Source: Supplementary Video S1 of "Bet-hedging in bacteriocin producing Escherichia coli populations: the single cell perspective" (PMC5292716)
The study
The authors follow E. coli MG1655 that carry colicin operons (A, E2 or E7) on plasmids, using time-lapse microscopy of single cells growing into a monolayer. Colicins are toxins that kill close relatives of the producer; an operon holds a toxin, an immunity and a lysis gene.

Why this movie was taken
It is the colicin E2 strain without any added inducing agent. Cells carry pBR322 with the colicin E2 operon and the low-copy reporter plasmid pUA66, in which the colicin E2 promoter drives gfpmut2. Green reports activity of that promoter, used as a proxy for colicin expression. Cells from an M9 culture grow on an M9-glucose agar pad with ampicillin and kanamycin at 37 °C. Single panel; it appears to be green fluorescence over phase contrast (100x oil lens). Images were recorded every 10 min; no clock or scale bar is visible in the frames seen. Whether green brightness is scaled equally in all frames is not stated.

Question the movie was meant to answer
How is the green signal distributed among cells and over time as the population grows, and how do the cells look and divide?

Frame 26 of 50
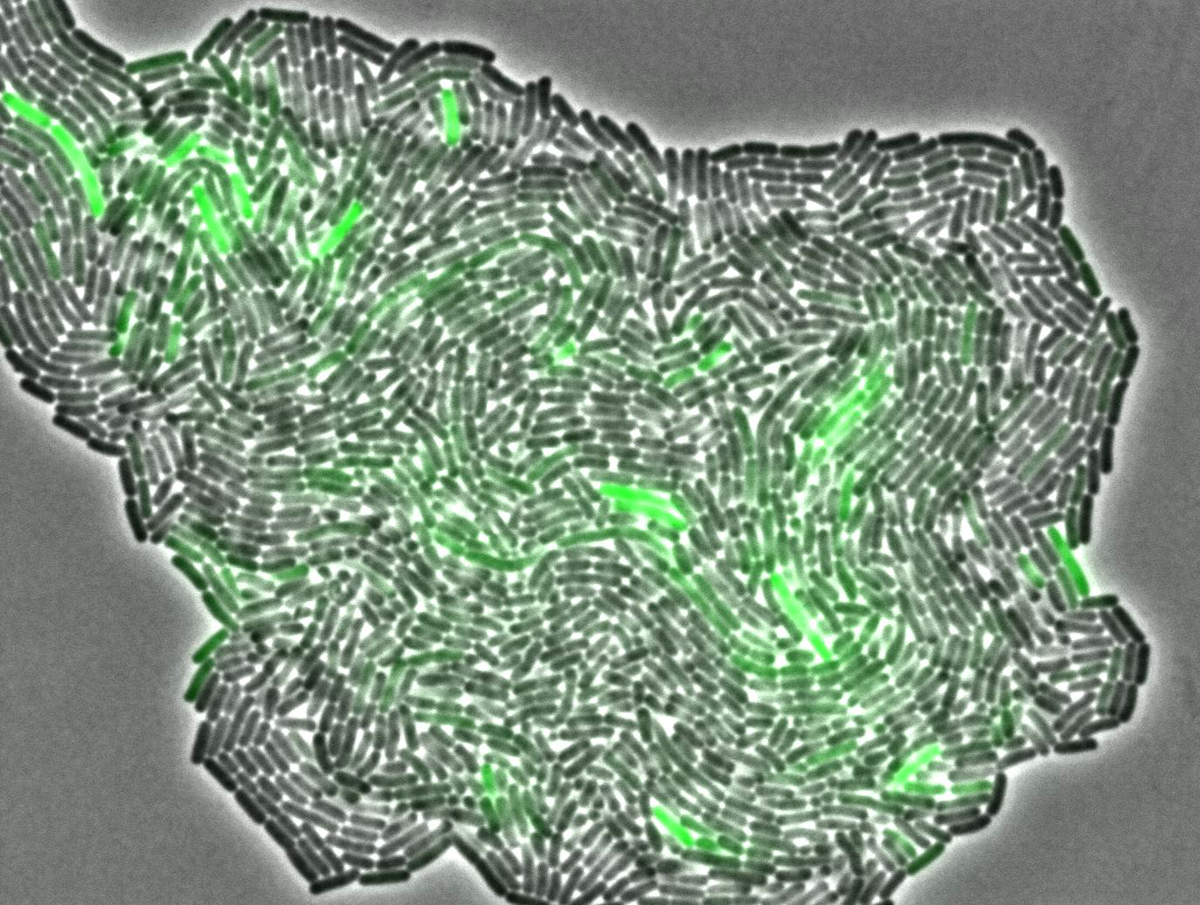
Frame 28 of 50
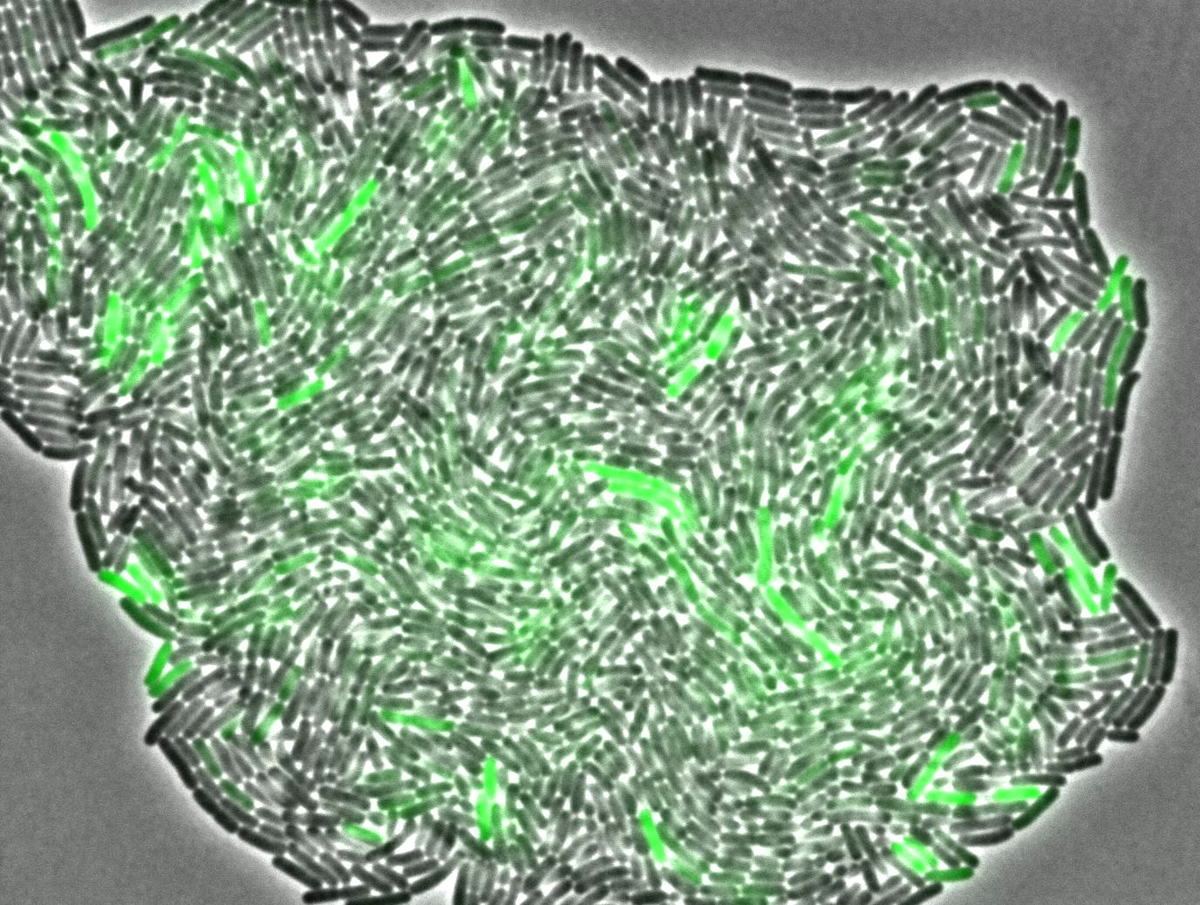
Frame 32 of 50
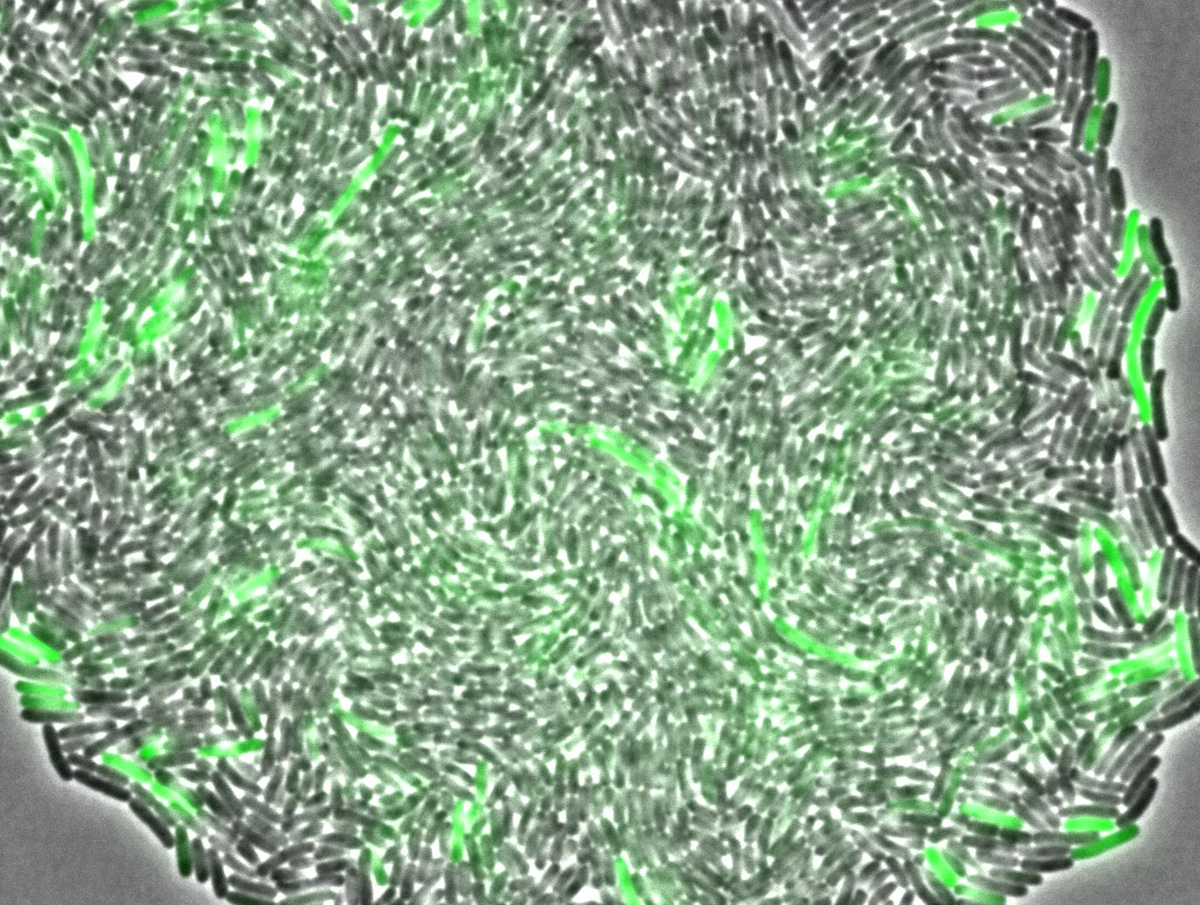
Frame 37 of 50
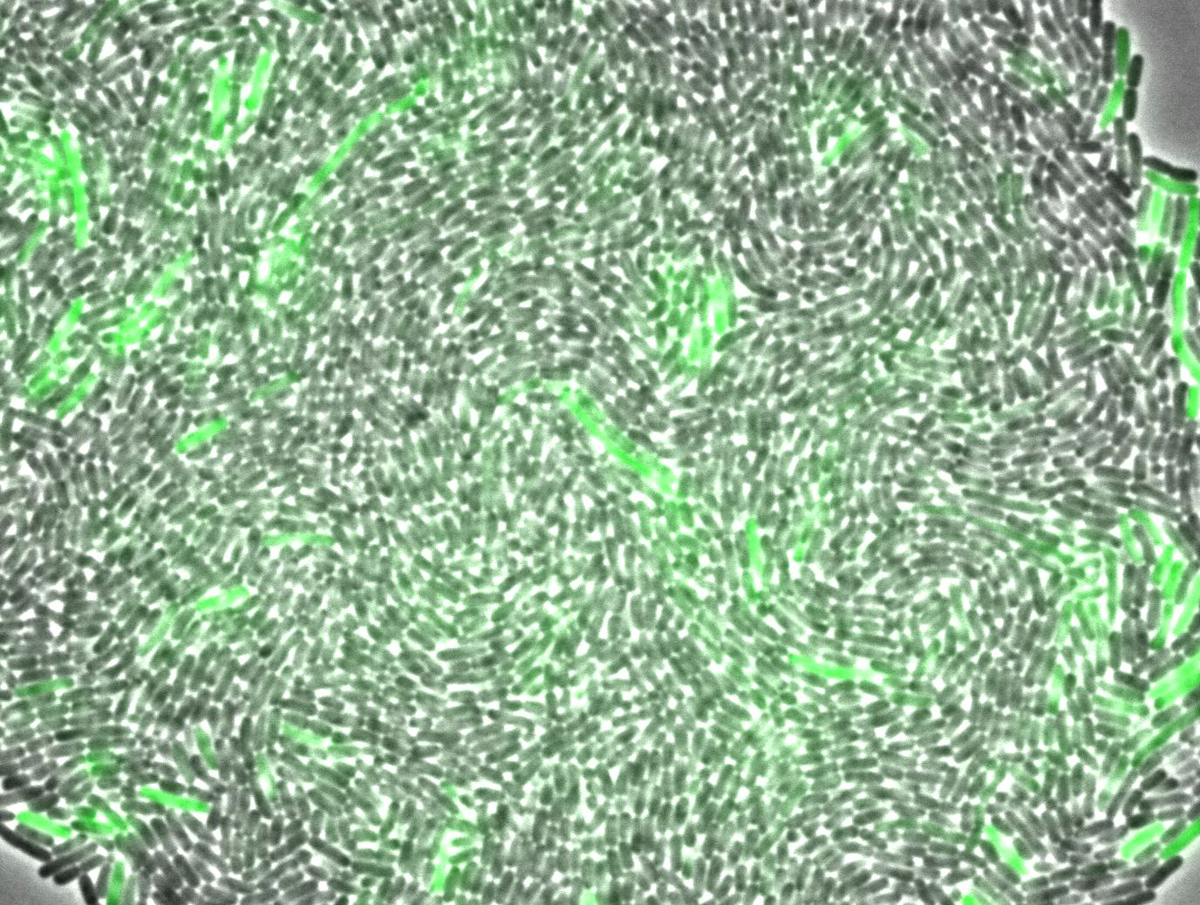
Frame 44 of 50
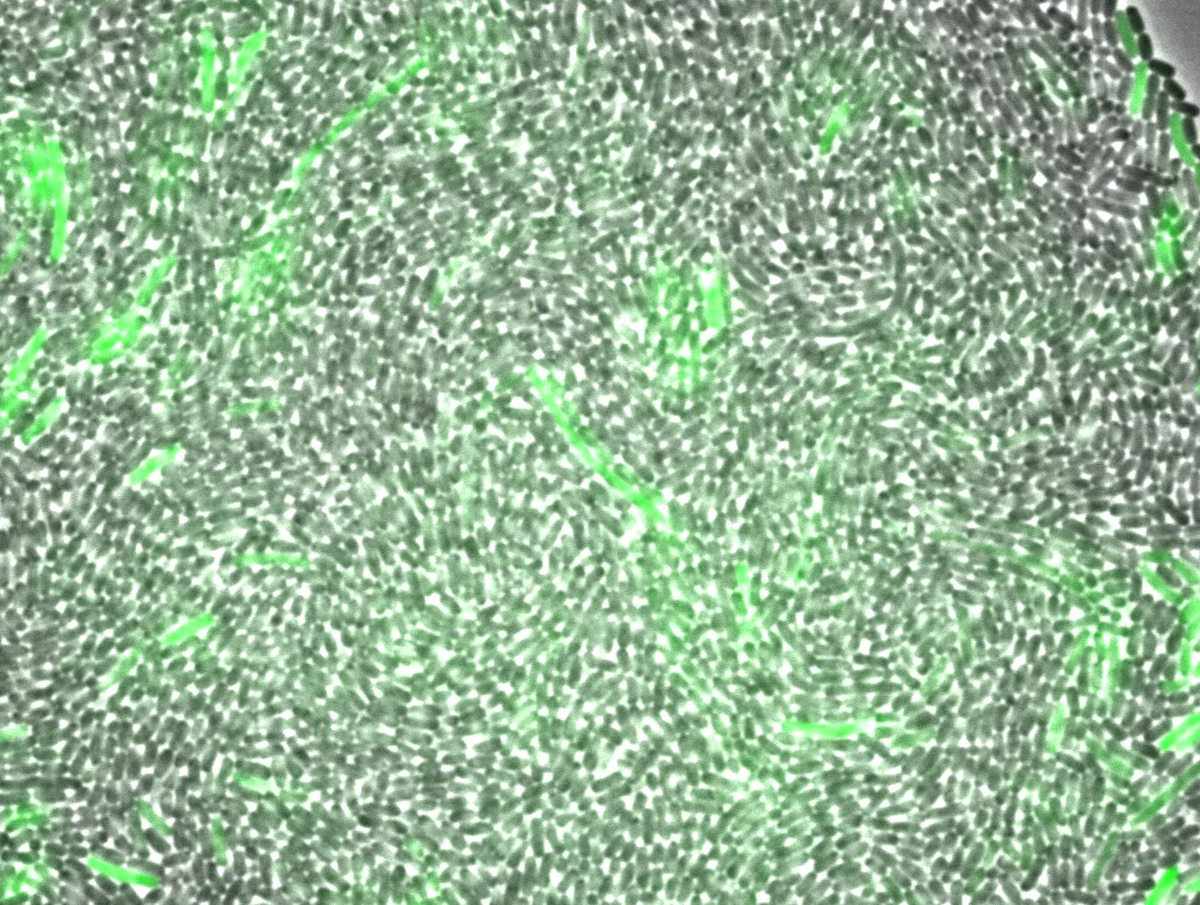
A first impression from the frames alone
A cell that switches the E2 promoter on within about ten minutes then appears never to divide, without becoming a filament. Seen: no rod stands out here at frame 22. By frame 23 one bright rod does, and it can be followed to the end (about 270 min) as one rod. It lengthens modestly up to about frame 28, then stays about the same length while dim neighbours multiply and become stubby. Its signal persists. Inference: the cell has stopped both division and elongation, unlike the rim filament, which kept elongating. SulA alone should block division but let growth continue, so DNase or expression burden, severe DNA damage or a dormant state could be added. The core was slowing and layering, so part of the arrest may not be specific to this cell.

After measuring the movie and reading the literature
Bright toxin-promoter cell becomes short, apparently undivided filament
One cell in a bacterial colony brightens over about two frames, lengthens to more than twice its neighbours and shows no clear division to the end, but whether it stopped growing sooner than the crowded cells around it could not be settled.

What failed comes first. The finding needs a test that this cell stopped elongating before its surroundings did. Four measures were tried and they conflict. A triangle of bright landmarks spread at 0.0136/min in area at frames 24-27, against 0.0047/min for the rod, but one corner was the rod. With the rod left out, the remaining two landmarks separated at 0.0019-0.0026/min, and registration of the green field with the rod masked gave about 0.0016/min in area and 0.0035/min along the rod axis. Its positive control recovered an imposed dilation. Phase patch matching failed in this interval. Layering hides growth from any two-dimensional measure, and individual dim neighbours could not be segmented after frame 26. A cell-specific arrest of elongation is therefore not shown.

What is seen, in 1 rod of 1 followed to the end: a bright rod persists from frame 23 to 50. It did not appear from nothing. At frame 22 a green rod of 66 px, longer than any segmented dim neighbour, was already there. It reached 108 px at frame 29, roughly 7 um by an estimated scale, within the paper's range for E2 expressers. So it is a short filament. Its visible length then fell to about 70 px while it was blurred and layered; tilt or covering is the likeliest reason, but late division cannot be excluded, because septa are unreadable after about frame 25.

On cause, the reporter-only movie helps a little. One cell there lights up at frames 48-50 and its glow lengthens from 45 to 138 px with no visible division while the colony grows 13-fold, 0.022 against 0.052 per frame. Phase is unclear after about frame 66, and the glow widens. If it is one cell, colicin is not required for a bright elongated cell, and the paper's statement that control cells do not elongate (n=20) has one exception. A colicin A rod looks similar for a few frames; an E7 rod divides.

Best explanation, about 55%: spontaneous SOS induction delaying division, with the late plateau mostly due to crowding and layering. SOS, sulA and DNase effects are untested. PMC9136515 already describes high-SOS cells with little division and slow elongation, and the source paper already calls expressers elongated and slow. Its doubling times are taken between consecutive divisions, so cells that never divide are left out. That sampling gap is a fair methodological remark; the finding itself is ordinary.

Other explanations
1. Cell-specific slowdown before the core slows (SOS with stronger damage). For: triangle test 0.0136 vs 0.0047/min, contaminated by using the rod as a landmark. Against: both rod-free tests. About 30%.
2. Colicin E2 DNase or expression burden as main cause. For: E2 expressers longest in Fig 2. Against: similar bright elongated cell in the reporter-only movie, one cell. About 10%.
3. Hidden division or two cells under one glow. For: gap f26-28, step f44-50, shortening. Against: single rod in phase f23-24; the gap coincides with clipping. About 25% for at least one late division (overlaps with the others).
4. Dormant or dead cell with stable GFP after f29: not testable.
5. Display/focus artefact: rejected for the rod's existence; about 75% likely for the shrinkage after f29.

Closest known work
Nearest: PMC9136515 (2022), opened at passages: high-SOS E. coli with division strongly delayed or absent for 5-20 h, filaments, elongation <0.1/h; spontaneous high-SOS cells also counted. Same: strong SOS-type promoter signal, no division, slow elongation. Differs: the growth link was with engineered breaks and there was no colicin operon.
PMC5292716 (source), opened: elongated slow expressers, SOS proposed.
PMC2994835, opened at passages: colicin/SOS promoters bright in rare cells, some filamentous; filaments also without SOS signal.
PMC4353708, opened at passages: E2 single-cell time-lapse under mitomycin; no elongation result in the passages read.
PMC4557116, abstract opening only: slow-growing cells show a DNA damage response.
Left as new: only the time course of one uninduced E2 cell, with its growth arrest unproven.

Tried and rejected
My first reading, that the rod slowed to a third of its surroundings before the core slowed, is withdrawn: it rested on a triangle with the rod as one corner, and two rod-free measures did not reproduce it. Phase patch matching gave physically odd values (0.91-1.0) at f24-27. Dim-cell segmentation fails after f26, so individual dim neighbours were not tracked. Rod trace broke at f25, f26, f28. Second rod unstable after f32. Green background changes between frames, so absolute brightness was not compared over long spans. Video S4's colony doubles in about 13 frames, which does not fit 10 min frames and a 21 min doubling time, so its rates are given per frame only.

